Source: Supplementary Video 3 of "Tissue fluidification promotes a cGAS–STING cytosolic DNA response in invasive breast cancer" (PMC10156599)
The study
The authors use doxycycline to induce RAB5A, a small G protein that regulates endosomes, in densely packed epithelial sheets. They ask how the physical state of the sheet relates to cell movement, nuclear mechanics and gene expression. Most of the work uses human breast epithelial cell lines.

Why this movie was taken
It extends the work to another cell type, HaCaT human keratinocytes. Cells were seeded at a high ("jamming") density, serum starved for 2 days, treated with doxycycline and filmed by phase contrast with or without EGF (100 ng/ml). The images are greyscale and no fluorescent marker is described. There are four panels: top row, HaCaT EV (empty-vector control); bottom row, HaCaT RAB5A; left column, without EGF; right column, with EGF. Frames were acquired every 5 min over 48 h; the printed clock, apparently hours:minutes, runs from 00:00 to 47:55. The file has fewer frames than that interval implies, so some time points may be skipped. Scale bar 100 µm.

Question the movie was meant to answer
How do cells in a packed, serum-starved keratinocyte sheet behave over two days with or without EGF, and with or without induced RAB5A?

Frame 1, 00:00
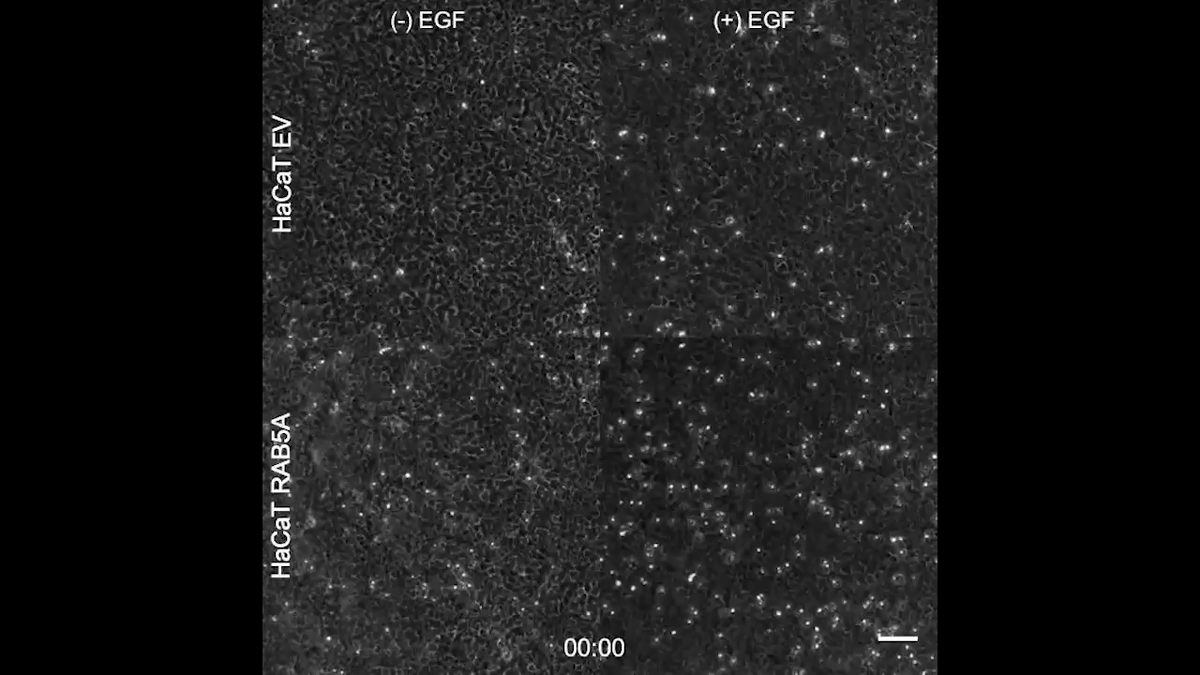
HaCaT keratinocytes form a cohesive epithelial sheet in which cadherin junctions tie each cell's actomyosin cortex to its neighbours'. At high density, a cell can move only if its neighbours yield or travel with it, so packed epithelia often jam. Serum starvation also removes growth factors that drive protrusion and division. The experiment adds back two inputs. EGF activates EGFR, which signals through ERK, PI3K and Rac to promote migration and proliferation. Induced RAB5A drives early endosome formation, and in other epithelia it enhances EGFR internalisation and endosomal signalling, alters junction turnover and can restore collective flow. The four combinations test whether either input suffices or both are needed.

All four sheets start essentially confluent: small cells abut in a fine mesh of phase-bright borders, with no obvious free edge to migrate into. Bright, rounded bodies dot the sheets, more densely with EGF and most with EGF plus RAB5A. These are probably dead or extruded cells lying on the layer, perhaps with some mitotic cells. The EGF sheets also show fainter borders, which could mean flatter cells but could equally reflect focus or well differences. Because these differences exist at time zero, they cannot yet be credited to treatment, and one frame cannot show whether the sheets are jammed.

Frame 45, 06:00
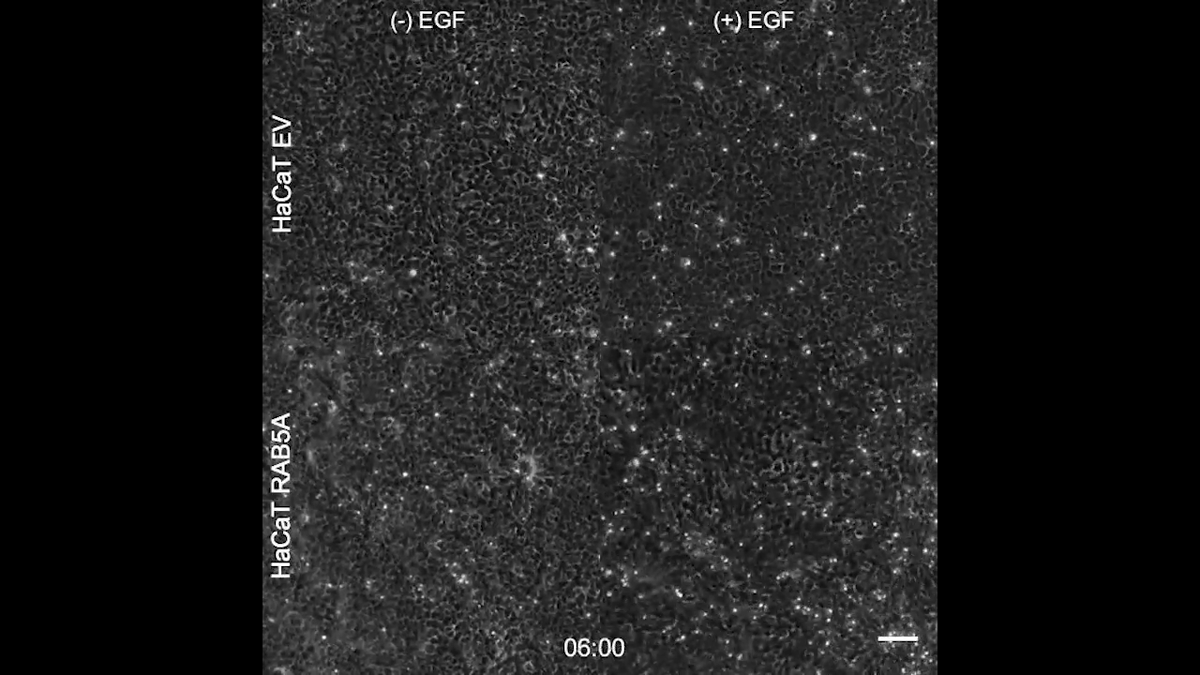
The RAB5A sheet given EGF remodels most over these six hours, whereas the other three largely keep their packing. From about 03:00, cells near its centre show increasingly distinct borders, many elongated with dark, phase-dense outlines, so they are probably changing height and shape as cortical tension and junctions are reset. EGFR signalling, prolonged from RAB5A endosomes, could drive this, although focus drift could also sharpen borders. The bright bodies are redistributed and thin out over the centre, which fits movement of the layer beneath but also drift of loose dead cells. No coherent stream can be followed yet.

EGF alone gives slightly clearer borders and only modest displacement in the control. Without EGF, the control mesh mainly coarsens locally. The RAB5A sheet stays packed, but one existing radial array tightens into a brighter ring by 05:00, with neighbours pointing inward, suggesting local contraction, perhaps around an extrusion site. RAB5A alone has therefore not visibly mobilised the whole sheet.

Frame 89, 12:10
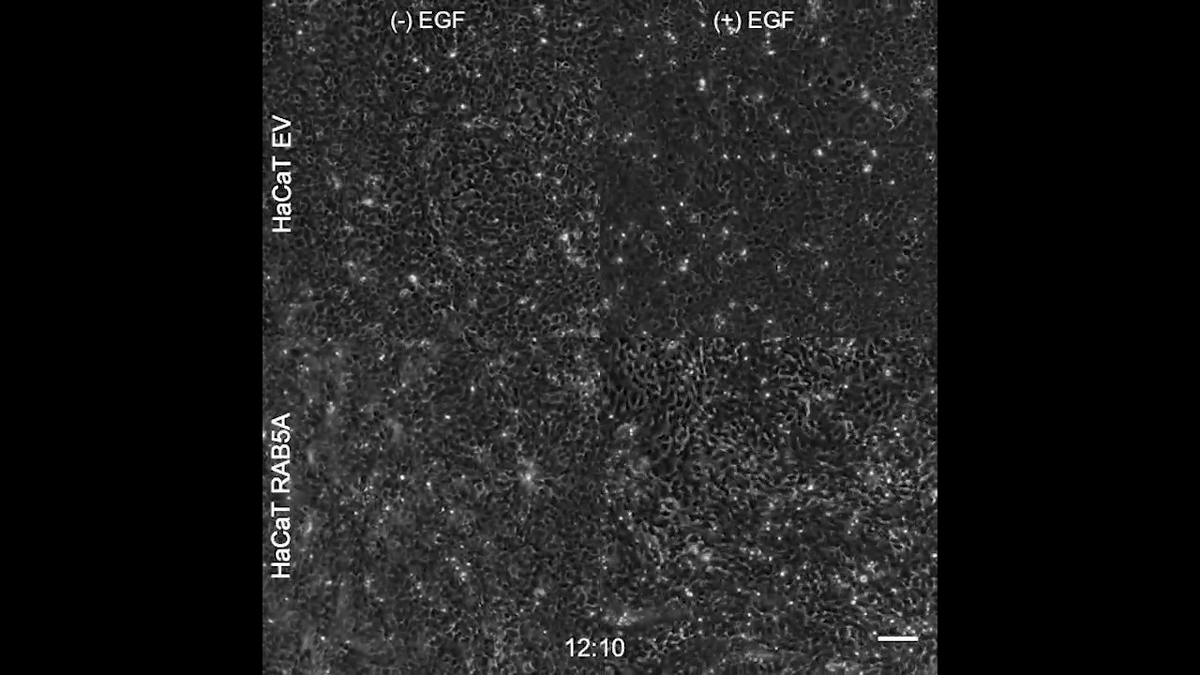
The RAB5A sheet given EGF becomes fluid. From about 06:00 local speed climbs, reaching 25-28 µm/h by 09:00, so a typical point in the layer travels about 110 µm by 12:10. The cells move in curved streams: neighbours more than 100 µm apart still move alike, yet different parts of the field head different ways. Elongated, strongly outlined cells spread through most of the layer and form alignment domains, some nearly at right angles. Focus drift alone would not transport the layer, so the earlier caution weakens. EGFR-driven Rac and ERK activity probably polarises the cells while junctions pass tension between them; in mammary epithelia RAB5A is known to promote EGFR internalisation and ERK activation (PMC12866692).

EGF alone also starts to mobilise the control sheet, but about five hours later. It stays near 4-6 µm/h until about 09:00, then drifts increasingly in one shared direction, at roughly 14-17 µm/h by 12:00, while keeping its fine mesh. Both unstimulated sheets keep their packing, at about 1-2 µm/h. In the RAB5A one, the ring closes into a compact bright focus from about 08:10, fitting local contraction or extrusion.

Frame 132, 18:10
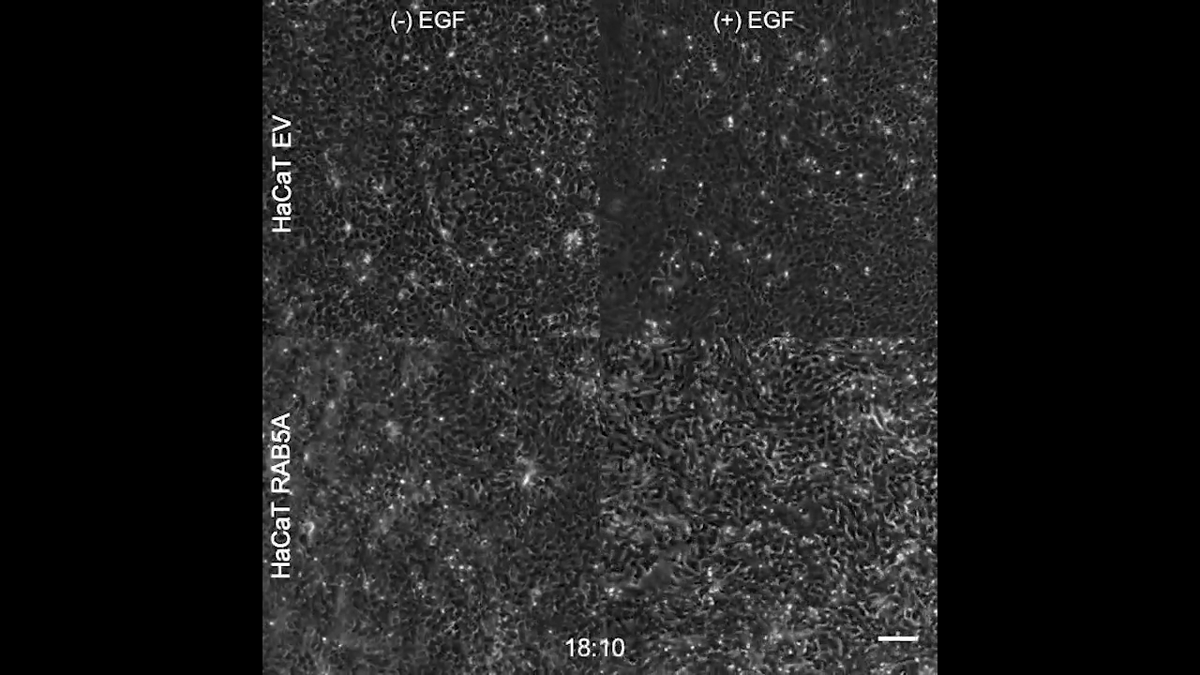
With EGF alone, the control sheet now flows collectively. Bright bodies scattered over the layer each travel about 120 µm in six hours along similar courses, and the mesh beneath moves with them, accelerating from about 17 to 26-28 µm/h. Loose debris drifting in the medium would not carry the cell borders along, so the keratinocytes themselves are moving. Cells along one side of this field also become finely elongated from about 16:00. EGFR signalling probably polarises cells whose intact junctions then coordinate their heading; published HaCaT sheets given the same EGF dose average about 26 µm/h (PMC12866692).

RAB5A plus EGF moves as fast but in a different pattern. At about 20-28 µm/h, broad streams partly share a heading until about 16:00, then turn against one another as their alignment domains form curved bands by 18:10. The layer is fluid, but its direction is losing reach across the field, perhaps because junctions and traction remodel continually.

Without EGF, both sheets largely hold their packing. The RAB5A focus stays in place, while a bright cluster gathers in the control, perhaps at an extrusion site, so RAB5A without EGF still does not mobilise the layer.

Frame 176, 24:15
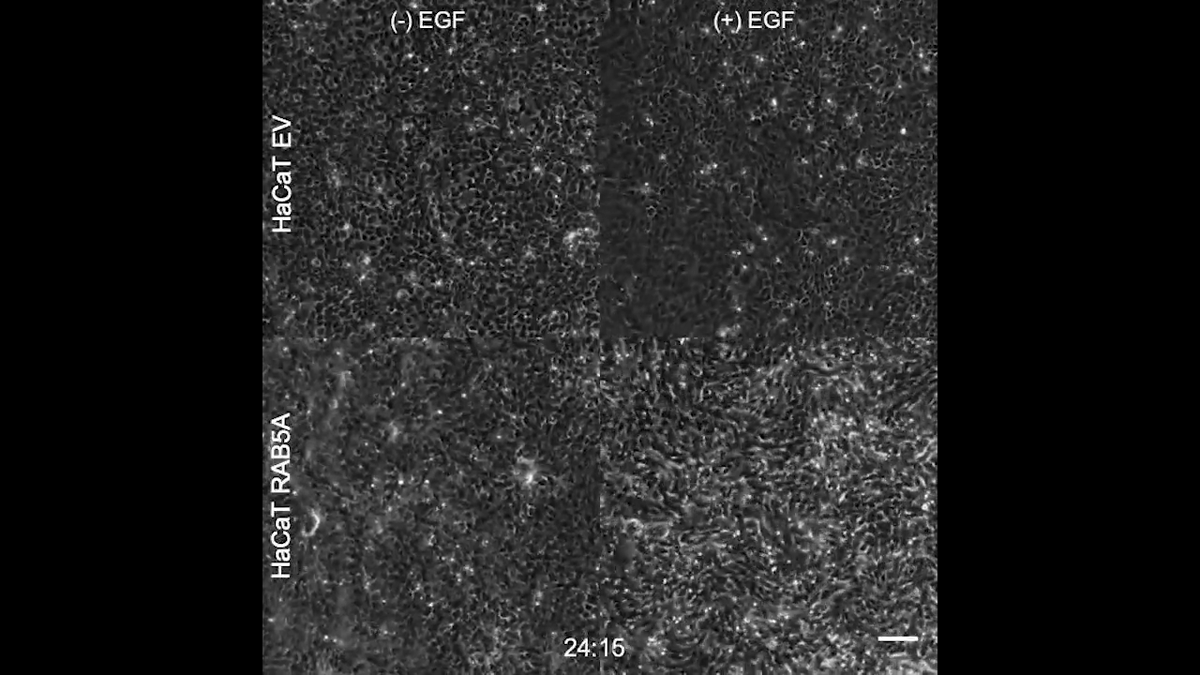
With EGF, the control sheet keeps accelerating and swings its heading by roughly a right angle while staying coordinated. Local speed rises from about 28 to 35 µm/h. The bright body followed earlier ends about 120 µm away, but it dips and then swings upward, so its path is nearly 180 µm. Cells hundreds of micrometres apart turn together, which fits polarity shared through junctions better than each cell steering alone. Behind them lies a broader area of faint-bordered cells, possibly flattened by stretch, though focus could contribute.

RAB5A plus EGF, which moved first, now slows from about 25 to 18 µm/h, and its streams become shorter and less persistent. Cells remain elongated but their alignment is largely rewritten within one to two hours: near-horizontal bands cross the lower half by 22:10, then give way to curved, differently angled domains. Rapid junction and traction turnover may prevent one heading from persisting.

Without EGF, both meshes mostly hold. The control cluster opens into an arc and a crescent enlarges in the RAB5A sheet, perhaps from local lifting or extrusion, without mobilising surrounding cells.

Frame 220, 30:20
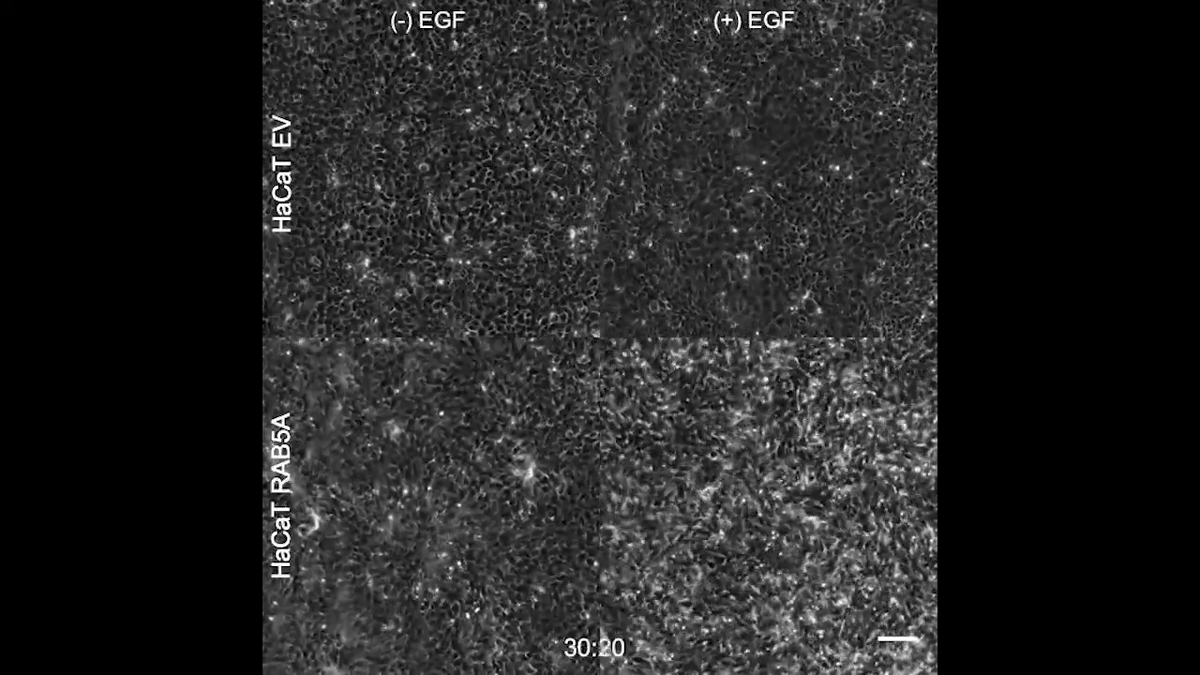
The EGF-treated control keratinocytes now flow at their fastest and most uniformly, the earlier bend having settled into a nearly constant heading. The whole visible layer advances about 200 µm in six hours, roughly 35 µm/h, and almost every part of the field moves the same way. EGF-driven polarity is probably shared through junctions across the field, so cells advance beside neighbours rather than thread between them.

RAB5A plus EGF does the opposite: it slows to about 12 µm/h, and a typical point shifts only about 40 µm. Long curved bands break up from about 26:20 into shorter patches pointing many ways, and cells farther apart than about 100 µm hardly move together. Cells remain irregular and keep rearranging, so the sheet has lost speed and range rather than returned to a packed mesh. Crowding from division might contribute: serum-restimulated HaCaT sheets begin dividing 25-30 h after stimulation (PMC6131553), though division is not resolved here.

Without EGF, the control stays still and its arc condenses. In the RAB5A sheet, cells begin from about 28:30 to draw in at about 4 µm/h toward a cluster of loose bodies, forming a faint radial array: probably local contraction, reaching much farther than single cells.

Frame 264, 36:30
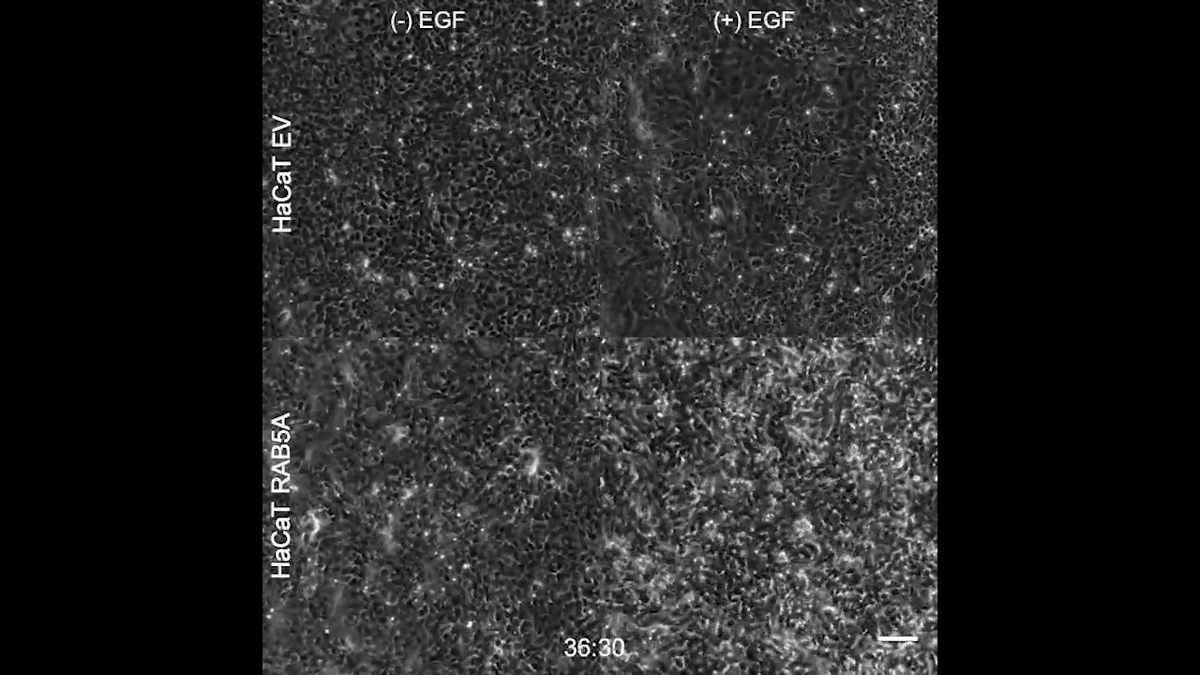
The EGF-treated control sheet remains a coherent flow but slows, from about 37 to 26 µm/h, and veers toward one flank. Most of the layer still advances 150-210 µm, so flow fades before it breaks up. From about 34:20 a wavy, phase-bright ridge sharpens beside a broad zone of faint-bordered, apparently larger cells, while the far flank stays finely packed. Keratinocytes are probably thinning in one region and crowding into another: with junctions intact, a local mismatch in speed becomes stretch or compression.

With RAB5A plus EGF, cells creep at about 11-13 µm/h in short patches without a shared heading, with a curved band re-forming by 36:30. One compact bright focus stays almost in place from 31:15 onward, matching the small net transport. The focus may be a small mound or piled-up cells.

Without EGF, the control stays packed. In the RAB5A sheet the inward pull toward the loose bodies lasts until about 31:00, then reverses: from about 32:00 cells there move back out, and those on one side are drawn at up to 8 µm/h toward the older bright focus some 300 µm away. By 34:30 this stops. Neighbouring contractile foci probably tug on one cohesive layer, giving transient local displacement but no sustained flow.

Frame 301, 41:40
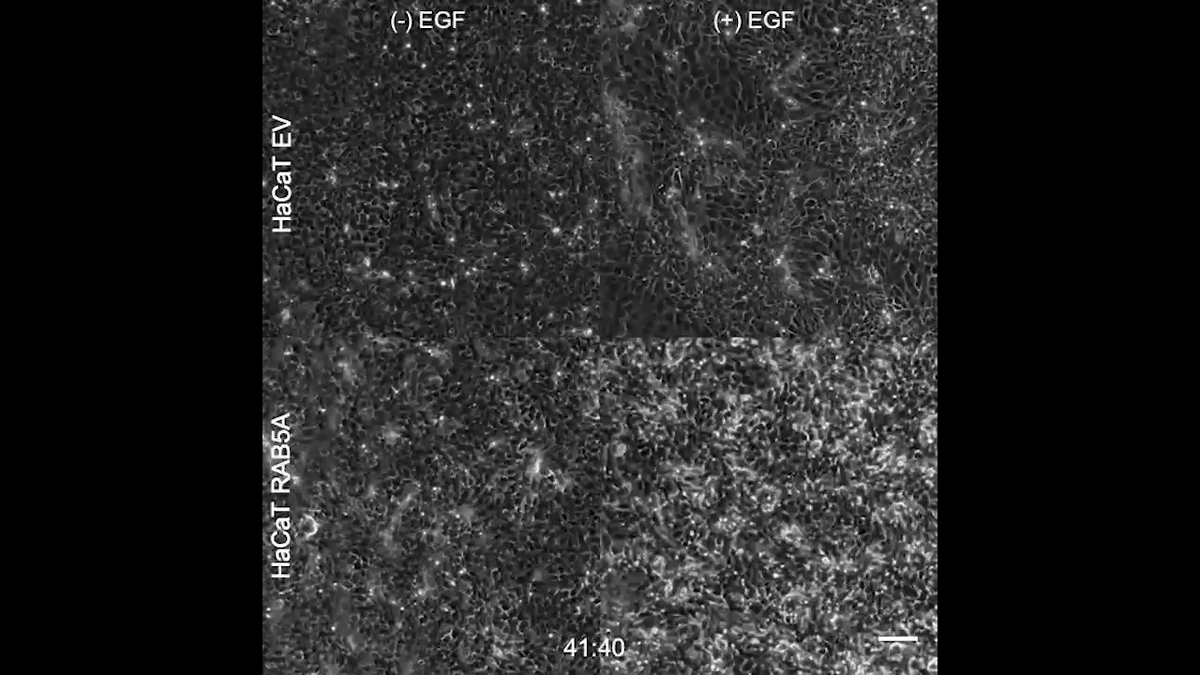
The EGF-treated control sheet stops flowing as one. Local speed falls from about 26 to 15 µm/h and parts of the field increasingly head different ways. The phase-bright ridge shifts about 50 µm, extends obliquely and splits into segments. The faint-bordered zone resolves into large, clearly outlined cells, and motion there spreads the layer by about 4-6% of its area per hour, while motion on the finely packed far flank draws cells together at about 5-8% per hour. Cells therefore seem to be stretched in one place and compressed in another, although movement out of the plane could absorb some of this. From about 39:10, elongated cells fan around new bright foci, and by 41:40 one corner of the far flank also contains larger, elongated cells. Intact junctions probably let local contraction or crowding stretch cells nearby; focus may sharpen borders but would not create radial alignment.

With RAB5A plus EGF, the re-formed curved band dissolves by about 38:10 and short patches keep turning, but slowly, at about 10-12 µm/h. The compact focus flickers and shifts only about 30 µm.

Without EGF, both sheets remain largely packed. The RAB5A crescent rounds into a ring, perhaps local lifting, without mobilising its surroundings.

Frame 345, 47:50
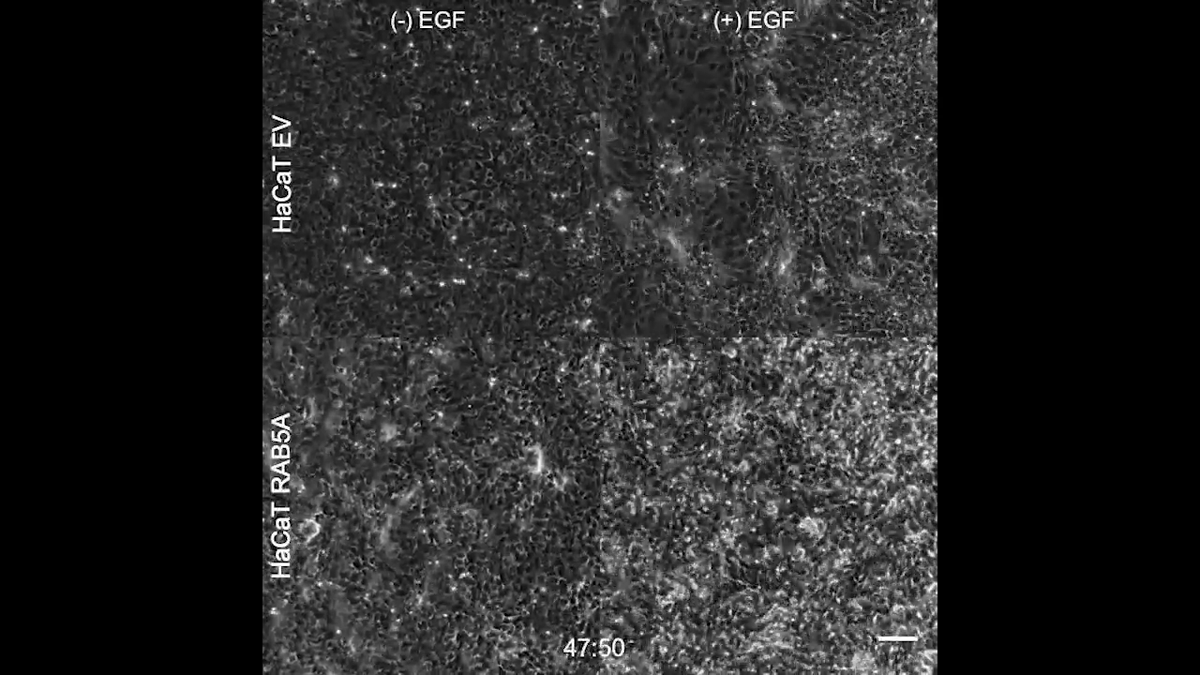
The EGF-treated control sheet has lost its shared flow but still redistributes cells locally. Cells move at about 12-15 µm/h, with no heading held across the field. The ridge segments join into one oblique crest by 42:35-43:40. Its upper part is then carried to the edge of the field and partly out of view, while the lower part stays as a shorter band, shifting only some 50 µm. A second bright band farther along stays nearly in place, with cells drawn out beside it. Keratinocytes probably crowd at these boundaries while large, flat-looking cells persist between them.

With RAB5A plus EGF, cells still rearrange but now slowly, at about 8-10 µm/h, roughly a third of their speed at 09:00-14:00. A roughly horizontal band crosses the middle by 46:45 and is largely lost by 47:50, leaving short, mixed patches. The compact focus moves about 50-60 µm, mostly after 43:40.

Without EGF, both sheets keep their packing and bright foci to the end, the RAB5A one with small local shifts of about 2-4 µm/h. Thus in these fields EGF is needed for sheet-wide movement, and RAB5A alone does not replace it. With EGF, RAB5A is associated with an earlier start, swirling streams and an earlier slowdown; EGF alone gives a later, longer and more uniform flow.

